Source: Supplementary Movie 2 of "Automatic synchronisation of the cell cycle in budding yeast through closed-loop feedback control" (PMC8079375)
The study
The authors grow engineered Saccharomyces cerevisiae in a microfluidic chamber 3.5 µm high, which keeps cells in a monolayer, switch the medium by computer and follow cell cycle phase by microscopy.

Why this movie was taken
It tests a preset (open-loop) medium schedule on the "non-cycling" strain. This strain lacks the G1 cyclins Cln1-3 and carries CLN2 under a methionine-repressible promoter, so it is designed to cycle only without methionine. Methionine-free pulses (-MET) of 30 min are given with a 75 min period, otherwise methionine-rich medium (+MET); glucose, 30 °C. Left: phase contrast. Right: "Fluorescent Reporter", shown in cyan, presumably the YFP made from the CLN2 promoter, expected to peak in late G1. Plots below, drawn over time: mean fluorescence (a.u.), budding index (B.I., estimated % of cells in S-G2-M) and input medium. Images every 2 min, 40x objective; time axis 0-1000 min. No scale bar.

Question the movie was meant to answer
How do cell number, reporter signal and budding index behave over time under this repeated medium schedule?

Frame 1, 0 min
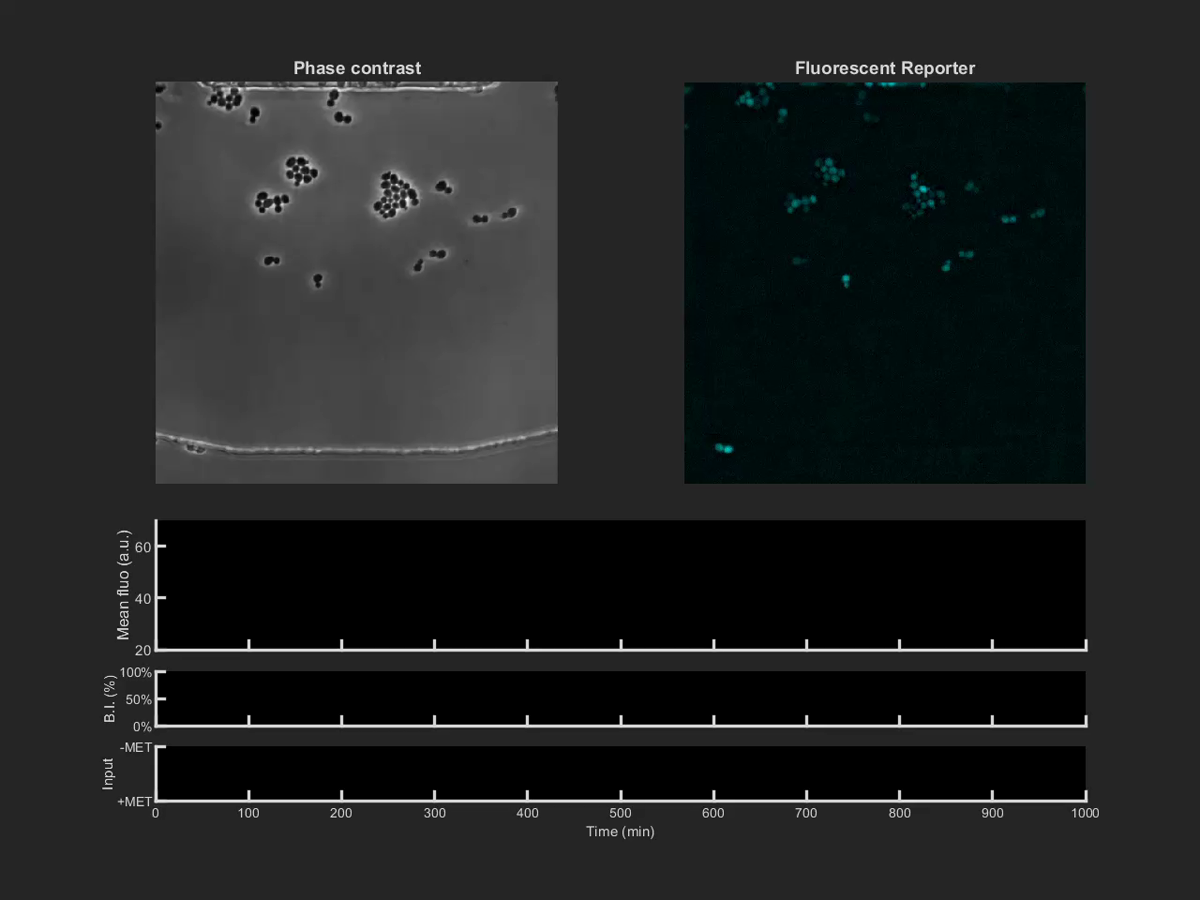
These budding yeast cells have had their decision to enter the cycle handed to the medium. Normally Cln3 with Cdk1 starts relief of Whi5 repression on SBF, and SBF switches on CLN1 and CLN2; their products feed back to commit the cell to budding and DNA replication at Start. This strain lacks all three native G1 cyclins, so its only Cln is Cln2 from the methionine-repressible promoter. Without methionine, cells should make Cln2 and pass Start; with it, cells finishing mitosis should wait in G1 while still growing in mass. The CLN2-promoter reporter, presumably YFP, reads late-G1 transcription, with a lag for maturation. The experiment asks whether 30 min methionine-free pulses every 75 min can pull independent cell cycles into step.

At the start, the population is sparse, a few dozen cells in small colonies and mother-bud or mother-daughter pairs, with ample room to grow as a monolayer. Small buds sit beside nearly equal-sized partners, and reporter brightness differs from cell to cell even within one colony, so the cells appear to occupy different cycle phases. They were probably cycling in methionine-free medium beforehand. The plots are still empty, so neither budding index nor response to methionine can be judged yet.

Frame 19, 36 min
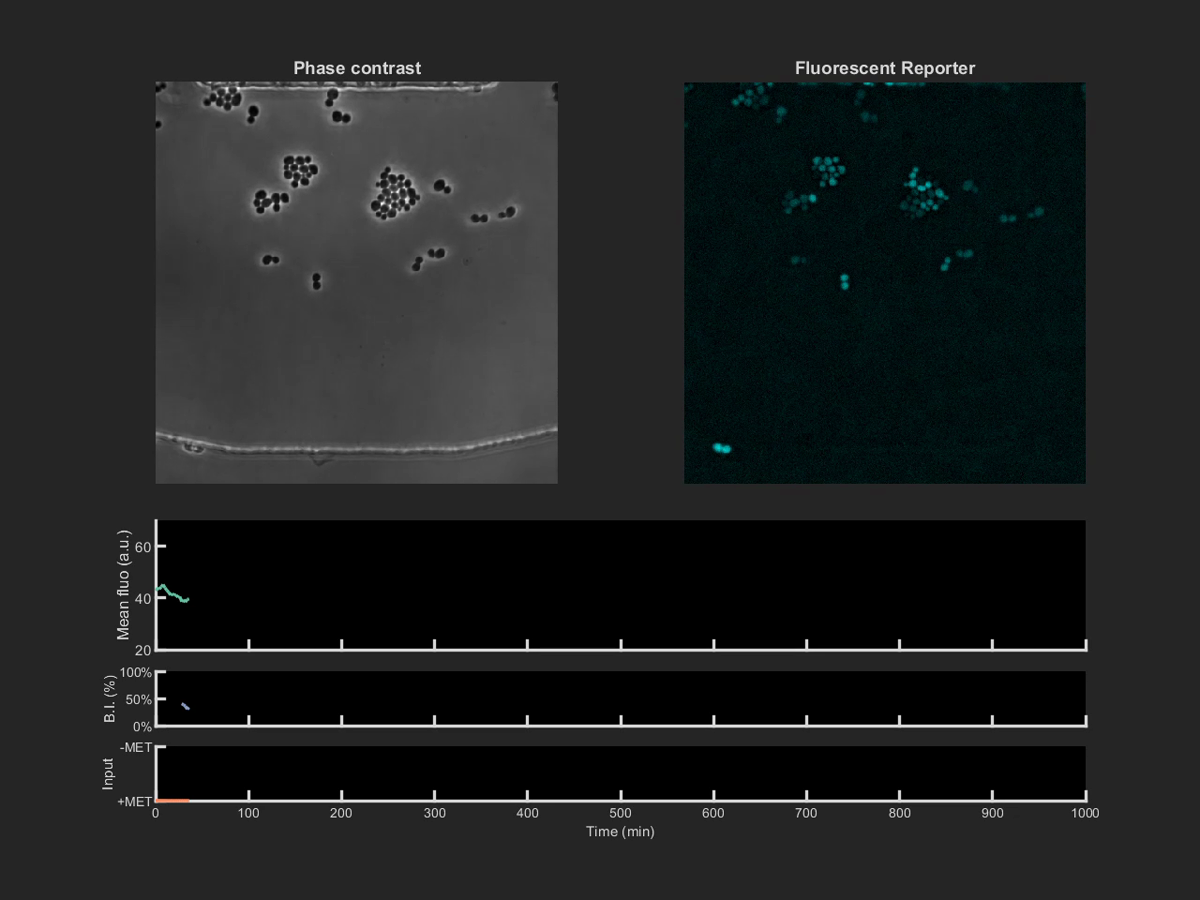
Methionine is holding back new entries into the cycle, while cells already past Start carry on. The medium has been +MET throughout, so CLN2 transcription from the methionine-repressible promoter should be off, and Cln2, with a half-life of about 10 min (PMC5221467), should soon be gone. Committed cells no longer need it: the isolated mother with a small bud enlarges that bud to nearly her own size. At least four new buds also emerge in the colonies between about 18 and 36 min, probably from cells that passed Start before Cln2 ran out. Their further growth depends on Clb-Cdk1, not on Cln2.

Mean reporter rises briefly to about 45, then falls to about 39. That fits already-made YFP maturing, then being diluted by growth as SBF output wanes, since without Cln activity Whi5 should stay on SBF. The first budding index values, from 30 min, drop from roughly 40% to 33%, consistent with cells finishing mitosis and collecting in G1. Brightness still differs between neighbours, so the population is not yet aligned, and the first methionine-free pulse has not come.

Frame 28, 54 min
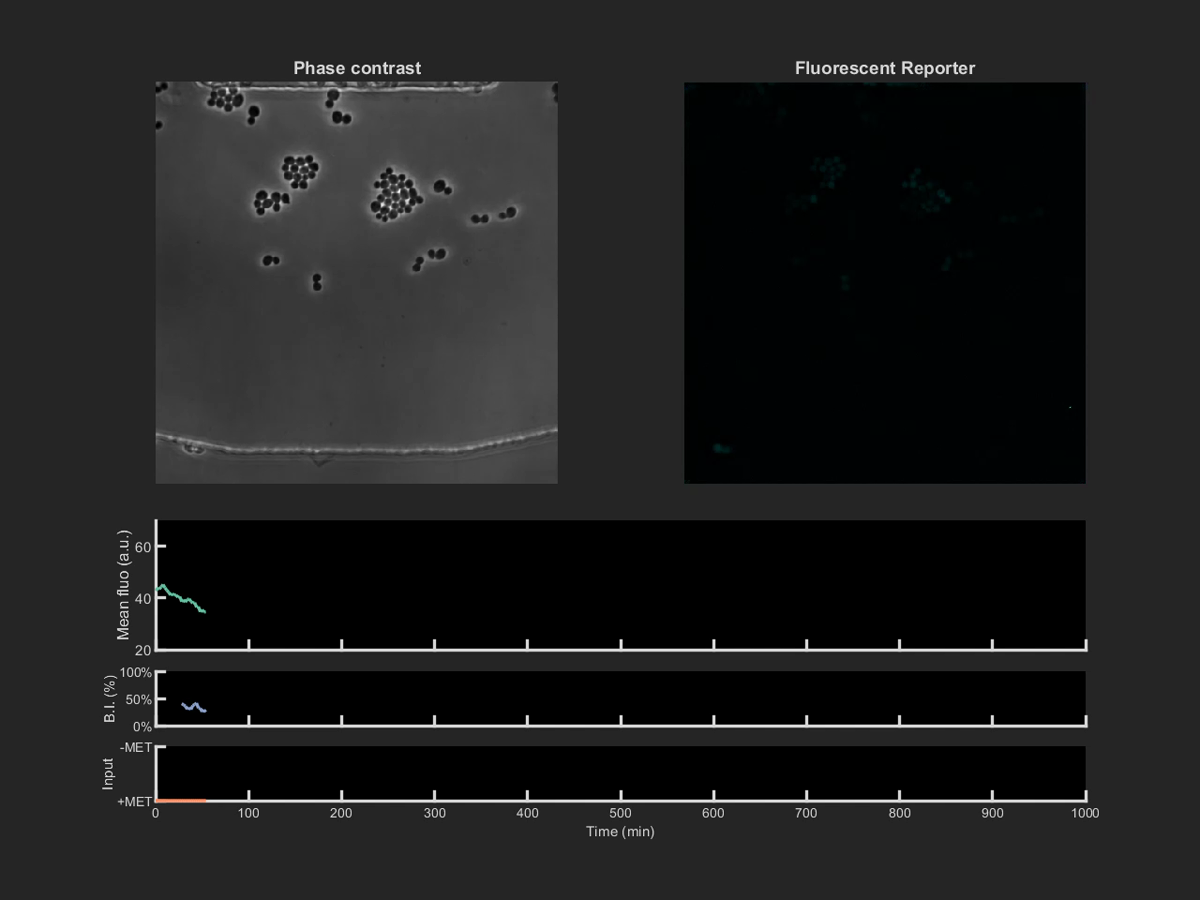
The cells are still in methionine, and the population keeps draining toward G1 while the old reporter thins out. Mean reporter falls from about 39 to 35, roughly a tenth in 18 min. That is close to the dilution expected if a fairly stable YFP is no longer replenished and the cells double in mass every 90-120 min, so CLN2-promoter firing is probably low in most cells. Bleaching, or background within the mean, could also shape this slope. The near-blackout of the reporter at 54 min is not a shutdown: cells and background dim together in one frame, because the display rescales to a single very bright pixel away from the cells.

Budding index rebounds to about 40% before dropping to about 28%. With so few cells, a handful of changed phase calls could cause that bump. Yet methionine is not a perfect block: one cell in a small colony, its brightest in reporter since the start, pushes out a bud tip by 54 min. Leaky CLN2 expression or a slow passage from an earlier Start could explain it. Colonies change little in outline.

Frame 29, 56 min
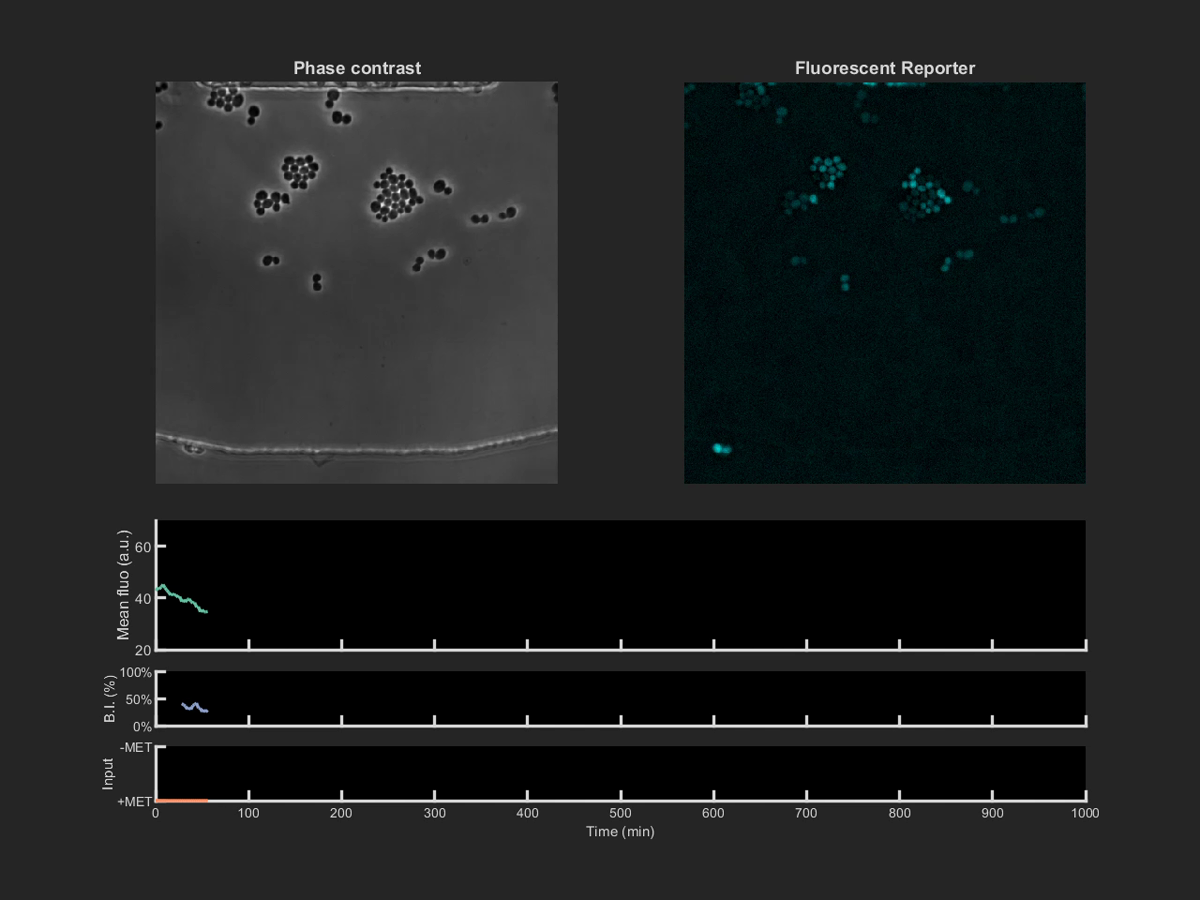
The cells remain in methionine, with mean reporter near 35 and budding index near 28%, and almost nothing changes in these two minutes. The exception is the reporter-bright cell that began budding at 54 min, whose tip is still present and slightly larger, so it is probably committed to a cycle despite the block. The reporter is visible again in the same cells while its measured mean stays flat, which supports the earlier reading that the dark frame was a display effect. A whole population could not lose YFP and then make and mature it again this fast.

Neighbours within one colony still differ clearly in reporter level, although all have had the same medium for nearly an hour. Since YFP is probably long-lived, this spread may largely record when each cell last fired the CLN2 promoter and how much it has grown since, rather than present activity. Methionine has therefore not erased the cells' separate histories, and about a quarter are still scored as S-G2-M.

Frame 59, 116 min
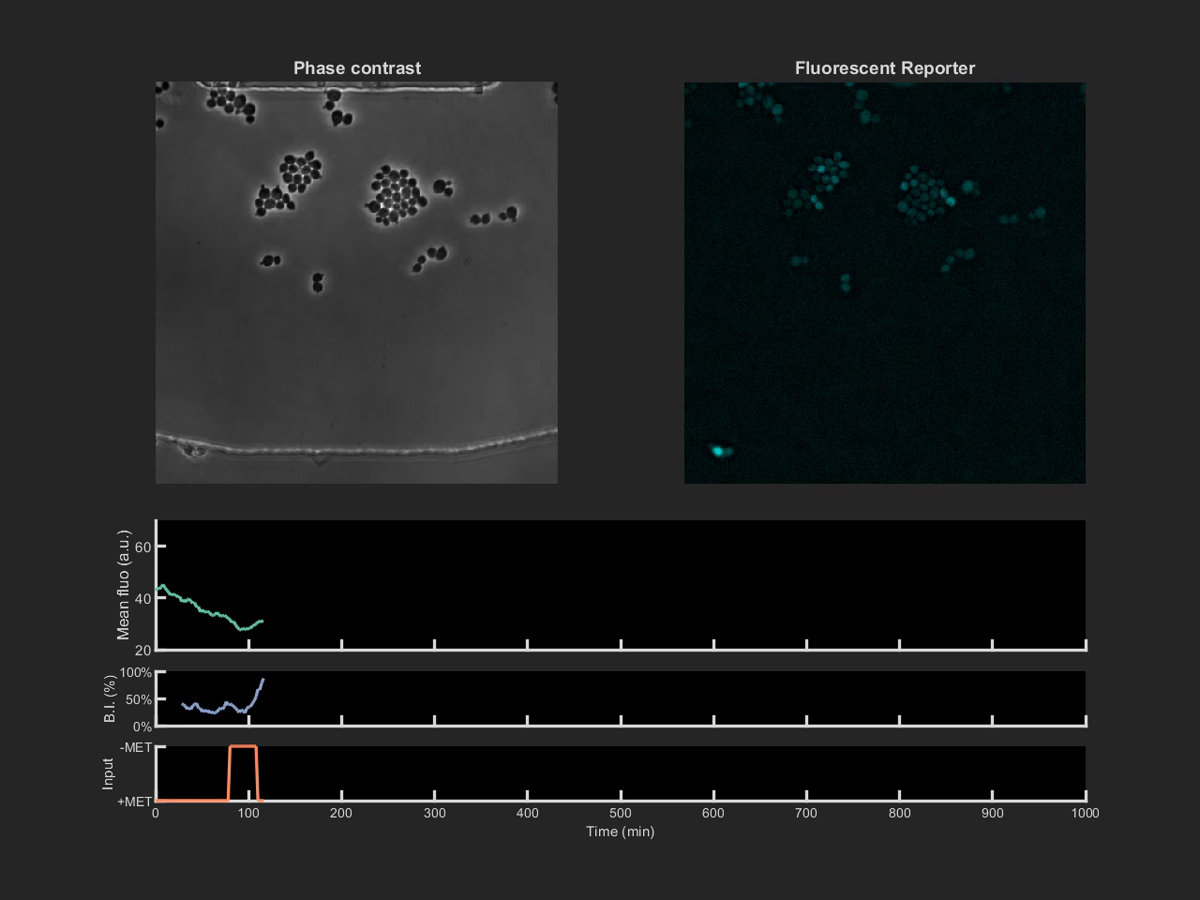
The first methionine-free pulse, from about 80 to 110 min, pushes most of the waiting G1 cells through Start almost together. Methionine withdrawal should induce CLN2, and Cln2-Cdk1 then removes Whi5 from SBF, which fires the CLN2-promoter reporter. Mean reporter bottoms near 28 at about 92 min and reaches 31 by 116, a lag that probably covers methionine washout, Cln2 synthesis and YFP maturation. Budding index falls back under 30% by about 96 min, then climbs to about 85%. This delay of nearly 20 min fits a similar strain, in which Whi5 left the nucleus about 18 min into such a pulse (PMC2797597). The index is still rising after methionine returns, as expected of committed cells that no longer need Cln2.

Small buds appear from about 102-110 min on isolated cells and at colony edges, independent support for the index, which may itself be estimated partly from the reporter. The rise is far too fast for unsynchronised growth. Cell number has changed little, since these buds have yet to separate. The index also drifted up to about 42% just before the pulse, but only one new bud was clear in methionine, so scoring noise probably contributed.

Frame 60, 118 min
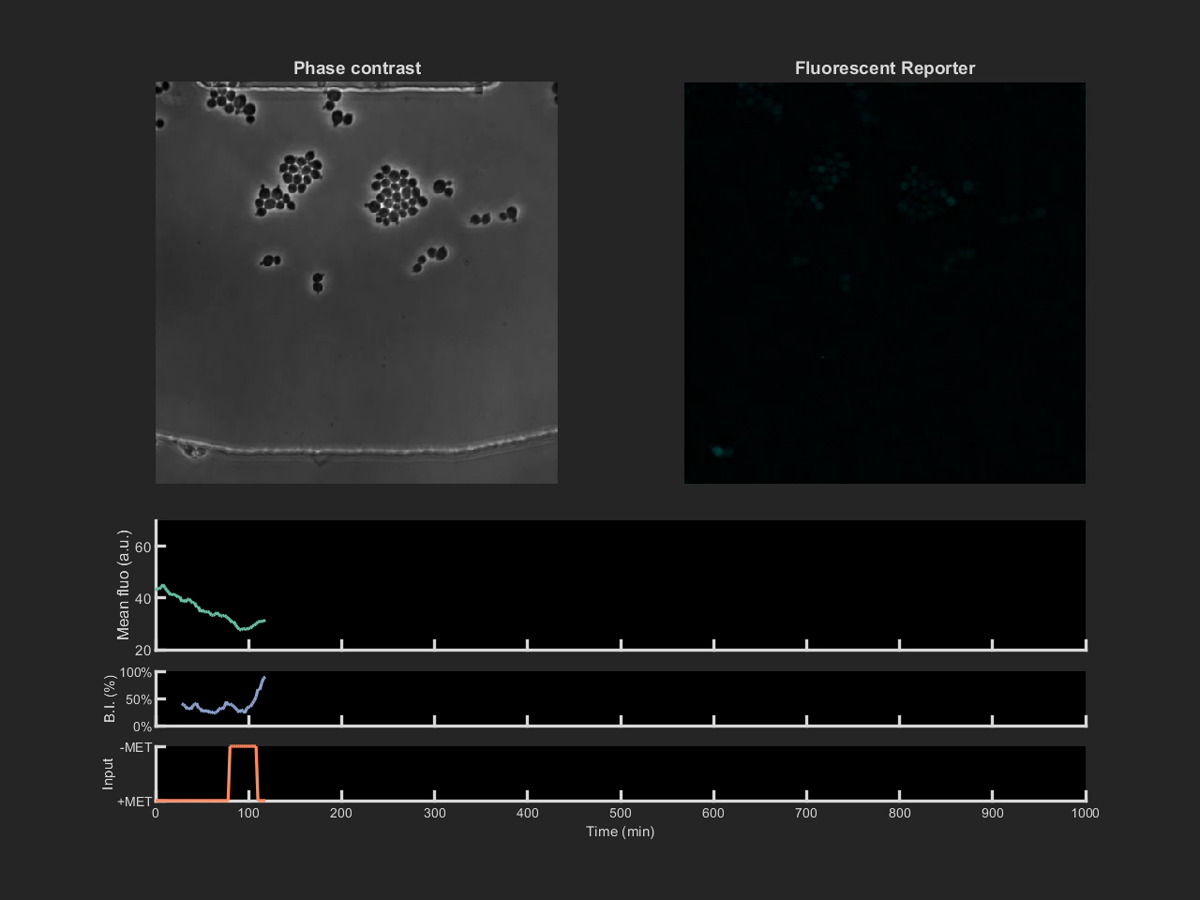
The cells remain committed to the cycle they entered during the pulse, and methionine's return about 8 min ago has not visibly reversed this. The budding index edges up from about 85% to 90%, while the colonies and their small buds look essentially unchanged in phase contrast. Cells that passed Start late in the pulse may still be reaching the S-G2-M call. Any leftover Cln2 should be short-lived, so few further entries are expected, but two minutes cannot show that.

The cells have not lost their reporter: measured mean stays near 31, although cells and background fade together in the image. As at 54 min, this is probably display rescaling, here with a tiny isolated bright spot away from the cells. Whether CLN2-promoter firing is now ending, as Clb-Cdk1 normally shuts off SBF after Start, cannot be told yet, because maturing YFP would hide a drop in transcription.

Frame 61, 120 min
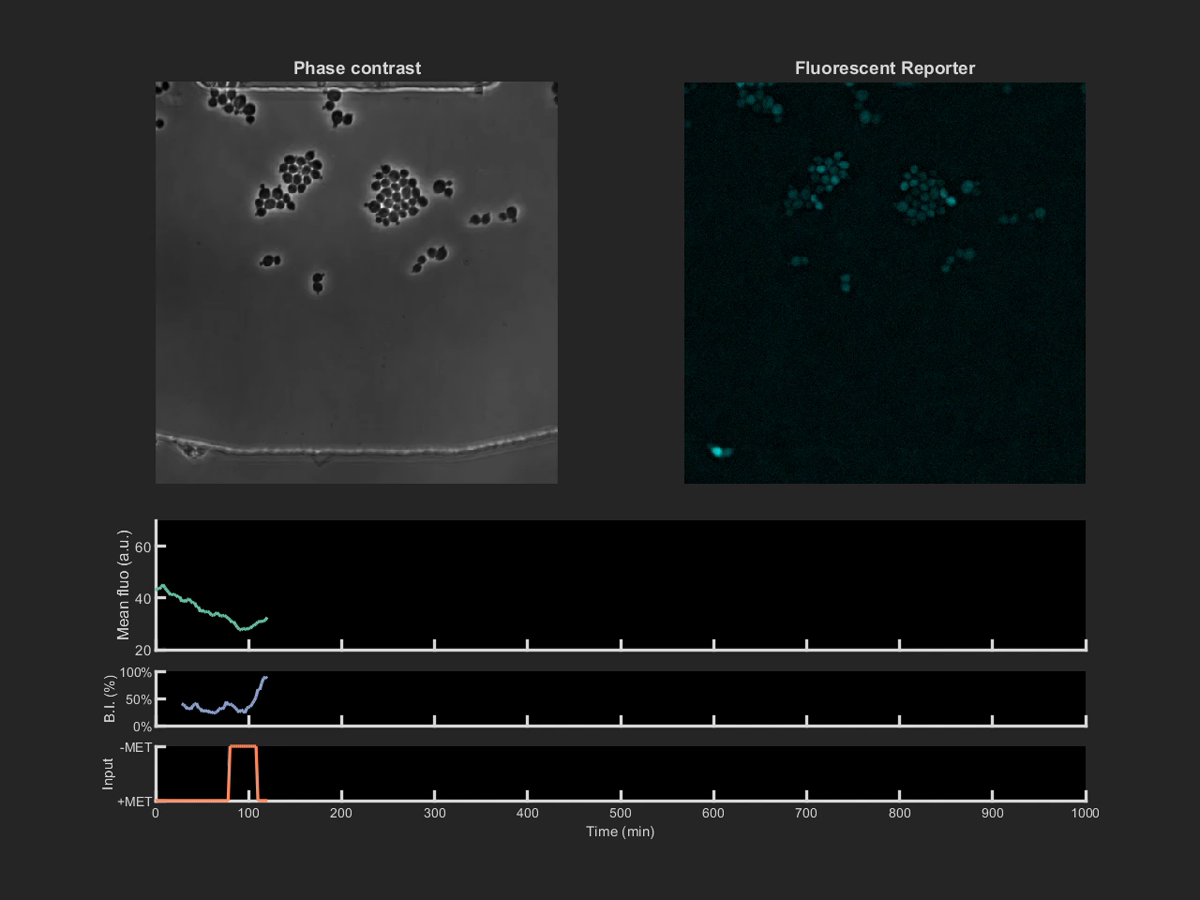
The cells remain in the S-G2-M state they entered during the pulse, and no bud visibly appears or separates in these two minutes. The budding index levels off near 90%, so the wave of entries may be ending about 10 min after methionine's return. That fits Cln2 being gone and few G1 cells being left to recruit, although a single flat step is weak evidence.

Mean reporter creeps up from about 31 to 32. YFP already made during the pulse is probably still maturing, so this does not show that SBF is still firing the CLN2 promoter. The cells are visible again against the background, and the isolated bright spot has gone, which supports display rescaling at 118 min. The same cells, such as one at the edge of the largest colony, stand out in both frames. Neighbours thus still differ in reporter content despite entering the cycle nearly together, probably through inherited YFP or unequal promoter firing.

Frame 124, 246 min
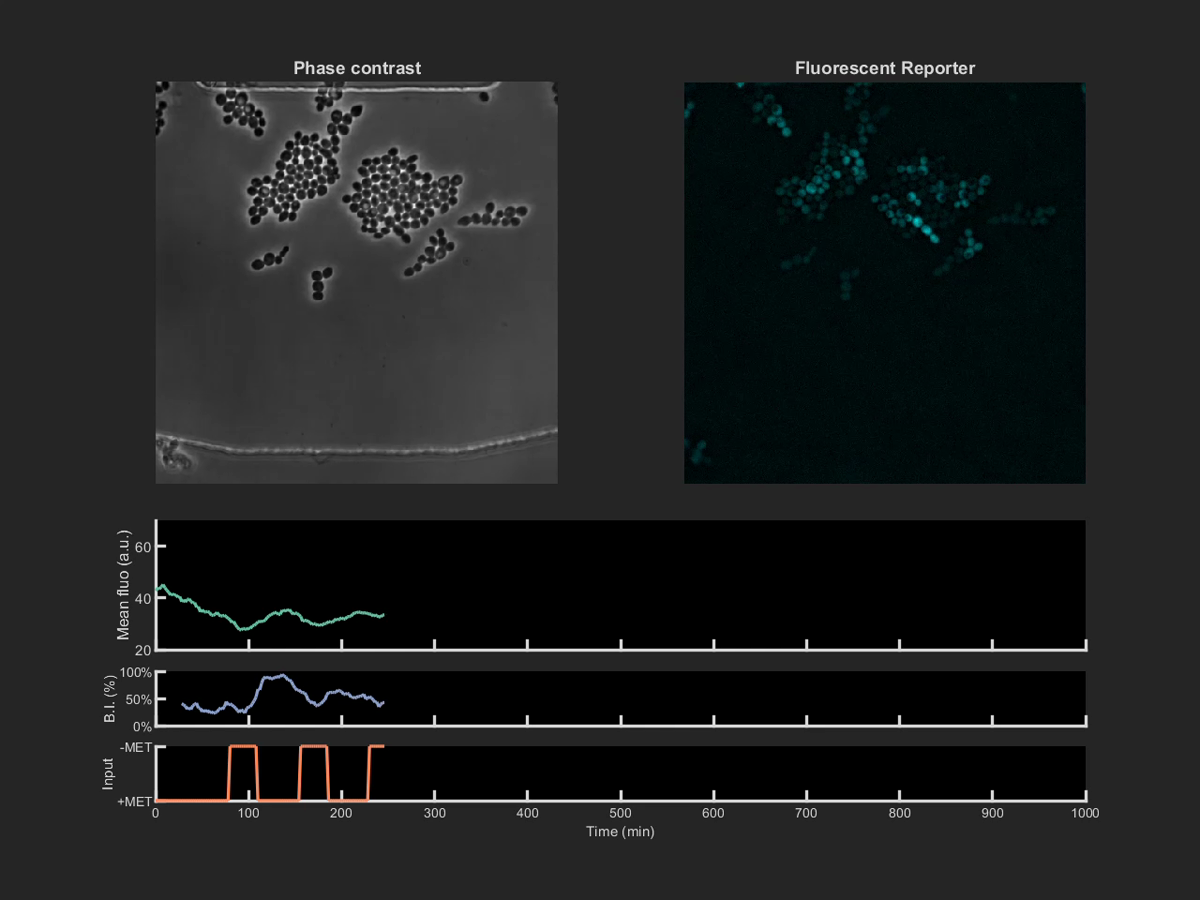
The cells finish the cycle launched by the first pulse, but the second pulse recaptures only part of the population. After holding near 90-93% until about 140 min, the budding index falls to about 38% by 174 min as divisions return cells to G1, and the larger colonies come to hold roughly twice as many cells. The second pulse (about 155-185 min) lifts the index only to about 65%, and a slow, uneven decline follows.

The response divides by family. In two isolated families, large mothers and their full-sized daughters stay unbudded through 246 min, apart from the smallest cell in one, and their reporter falls behind the colony's. A chain of cells at the largest colony's edge instead buds at about 200-210 min and becomes the brightest. Budding and CLN2-promoter firing thus agree on who passed Start. In similar cells, Start is all-or-none near a threshold of Cln2 (PMC2797597).

Timing may explain the split: about 65% were still scored S-G2-M when that pulse began, and a late division costs mother and daughter the Cln2 window alike. Small size alone cannot, since large mothers also wait. Mean reporter rises from about 30 to 34, peaking near 222 min. The third pulse, about 16 min old, has barely moved the index.

